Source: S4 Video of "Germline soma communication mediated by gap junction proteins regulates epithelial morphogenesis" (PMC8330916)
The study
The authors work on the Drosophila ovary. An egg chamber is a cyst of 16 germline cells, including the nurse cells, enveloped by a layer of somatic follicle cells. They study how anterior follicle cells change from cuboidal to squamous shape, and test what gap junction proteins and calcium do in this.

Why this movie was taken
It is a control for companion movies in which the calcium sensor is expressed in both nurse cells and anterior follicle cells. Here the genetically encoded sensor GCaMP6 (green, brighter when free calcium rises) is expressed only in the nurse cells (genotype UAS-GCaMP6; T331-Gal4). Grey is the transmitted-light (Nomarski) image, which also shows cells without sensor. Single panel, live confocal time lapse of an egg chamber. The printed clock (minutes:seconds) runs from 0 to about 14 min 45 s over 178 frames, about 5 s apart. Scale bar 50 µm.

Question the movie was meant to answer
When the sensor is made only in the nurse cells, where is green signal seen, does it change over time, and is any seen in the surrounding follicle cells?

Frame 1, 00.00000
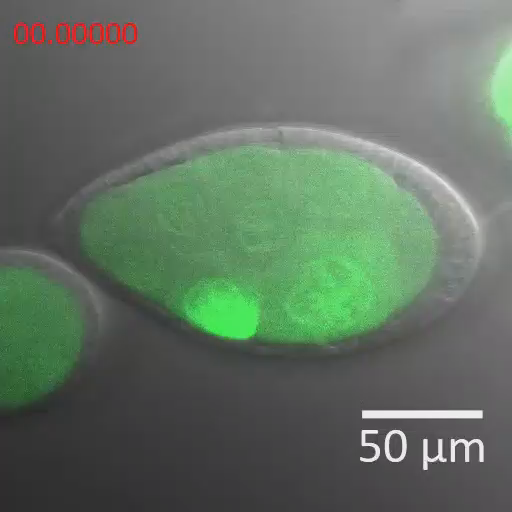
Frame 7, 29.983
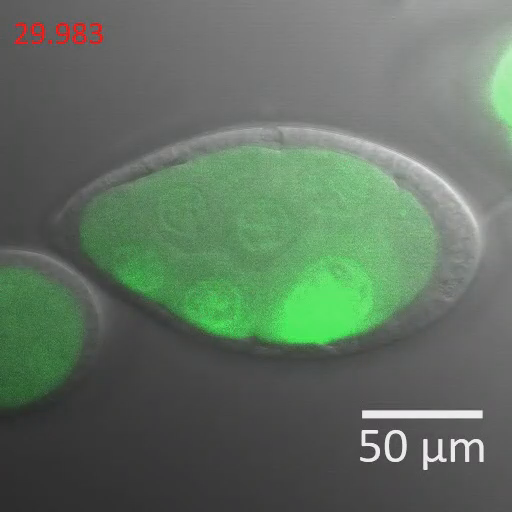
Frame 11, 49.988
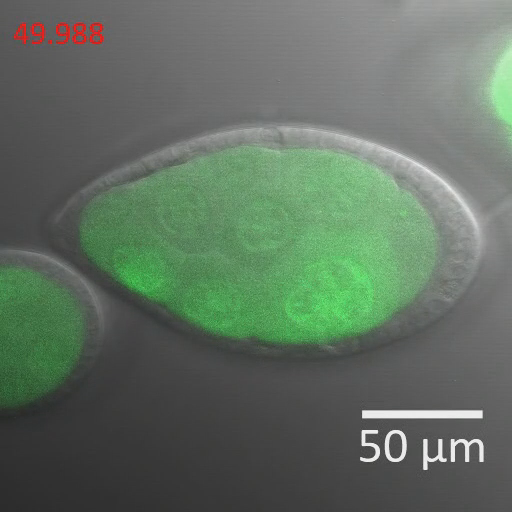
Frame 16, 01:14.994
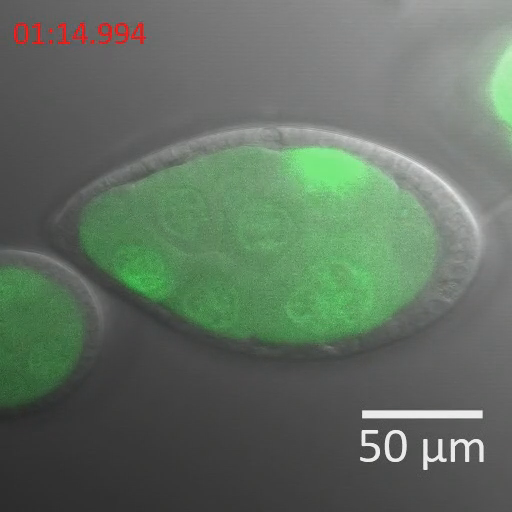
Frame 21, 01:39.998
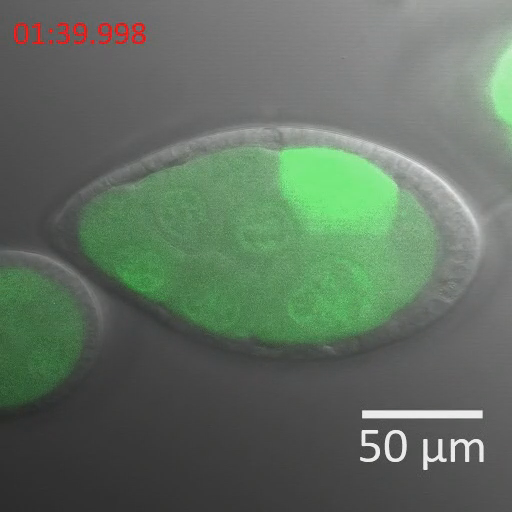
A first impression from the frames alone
A single follicle cell rounds up toward the germline during its neighbour's long calcium plateau and is never visibly extruded. Seen: a dark seam and slight notch exist in the layer from 0:00. The notch deepens around 2:25-2:55, while the adjoining nurse cell is near saturation, and by about 3:20 it is a rounded, granular body indenting the germline. It stays there to the end, with more internal structure late on. The nurse cells on either side fire at 1:15 and 4:35, the 12:15 rise starts right beside it, and the 14:45 patch lies nearby. Knowledge: follicle cells stop dividing around mid-oogenesis, and the chamber is roughly 165 µm long, so mitotic rounding is unlikely though not excluded. Inference: either a damaged follicle cell signals to the germline, or prolonged nurse-cell calcium (or contraction) stresses the follicle cell. The first wave precedes clear rounding, so the direction could be germline to soma. Distant cells also fire, so chance is possible.

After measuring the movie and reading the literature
A follicle cell rounds up, probably unrelated to calcium
One support cell around a fly egg chamber bulges into the germline over about seven minutes and then partly flattens again; a cell in another chamber, where no germline calcium flashes were seen, also became round, so the neighbouring flash is probably not the cause, although the real cause was not tested.

First, what could not be tested: these files hold no nuclear, membrane or death label and no z-stack, so the cause of the rounding remains open. The one proxy for damage, loss of green from a rounded cell in S5, was negative.

What is seen is one follicle cell in S4 whose inner rim pushes about 3.7 µm into the germline between roughly 1 and 8 minutes, while flanking layer patches shift little. The first reader's account needs three corrections. The outline is present by 0:45, before the adjoining nurse cell lights up. Inward movement starts at about 1:00-1:20, not 2:25. The bulge then retreats by about 1.3 µm and broadens.

The start coincides with the adjoining nurse-cell rise at 1:10-1:15. That is one event of one. Early frames are heavily compressed, bright green disturbs the rim measurement, and the cell's right edge, away from green, moves only from about 2:45.

The companion movies weaken the calcium account. In S5, where Zpg is depleted and no germline flux is visible, one tracked follicle cell at a nurse-cell boundary becomes a round body about 10 µm across in 14 minutes, and a second posterior cell appears to swell. S2 has round bodies in an oblique view, hard to interpret. S3, with abundant waves, shows none in the frames viewed. So rounding can be seen without visible waves. But the comparison is imperfect: germline green is dim in S5, the knockdown itself may stress cells, and the S5 cell expands sideways whereas the S4 cell narrows on one side.

The reverse idea, that this cell starts waves, rests on about 4 of 12 rises lying in the two adjoining nurse cells. The mild excess cannot be tested with two cells; the 1:15 patch is centred about 25 µm away and the other eight rises are 37-74 µm off.

Damage or explant stress is favoured because dissection is known to injure scattered follicle cells. Mitotic rounding is possible, as follicle cells move apically to divide, but no furrow or daughters appear. A moving optical plane is also possible: nurse nuclei change profile, and ordinary layer texture decays as much as the body's.

The source paper uses S4 only to show that the sensor stays in nurse cells; Fig 8 and the passages read do not mention rounding. Ten searches found no paper linking nurse-cell waves to follicle rounding, but the event looks ordinary and serves mainly as a caution about explant health.

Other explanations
MITOTIC ROUNDING (about 22%): for - inward rounding, late broadening, small oocyte; follicle cells move apically in mitosis. Against - 0 divisions, furrows or daughter pairs seen; large chamber. No nuclear label, so untested.
FOCAL SHIFT OR ROTATION (about 20%): for - nurse nuclei change profile (lower-right nucleus NCC falls to 0.14-0.26), posterior patches decorrelate, and ordinary layer texture decays as much as the body. Against - flanking cells stay recognisable after small shifts and only this site indents. No z-stack.
GERMLINE CALCIUM STRESSES THE CELL (about 8%): for - hinge at about 0:55-1:20 brackets the adjoining rise at 1:10-1:15. Against - 1 event, outline already present, green bleed, late edge movement, S5.
ROUNDED CELL TRIGGERS WAVES (about 3%): for - by my grouping of the onset list, 4 of about 12 rises lie in the two adjoining nurse cells (1:15, 4:35, 12:15, 14:45), where about 15% of the germline margin lies within 25 µm of the body, so a mild excess. Against - the 1:15 patch is centred about 25 µm away; the other 8 stay 37-74 µm away at their onset; two cells firing twice each is too few to test.

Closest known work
Nearest opened: PMC3863415 (passages) - dissection damage affects scattered follicle cells and adjoining nurse cells, even in careful preparations. Differs: fixed markers, no live rounding, no calcium. Left as new: only a live view of 1 cell in S4 (and 1 tracked in S5) rounding, with damage unproven.
PMC11075550 (opened, passages): wild-type follicle cells move apically in mitosis and reintegrate; no calcium, and no division seen here.
PMC5520696 (opened, passages): supernumerary polar cells are enveloped, round up and are extruded laterally; early stages, hours.
PMC5256874 (opened, passages): follicle-cell calcium waves from the same group; no rounding in the passages read.
PMC7703951 (abstract only): nurse-cell pressure shapes the overlying epithelium; abstract mentions no calcium waves.

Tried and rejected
Green half-maximum edge as notch depth: brightness changes shift it. Phase correlation gave exactly zero everywhere, probably fixed-pattern bias; patch matching used instead. Body texture change as an independent onset clock: no abrupt change at the rise, and no difference from control patches by the end. Loss of green as a damage marker: negative in S5, with no positive control. Onset map has refresh-frame false hits near frames 30-31, ignored. Bottom-layer bodies in S4 too unclear to count.

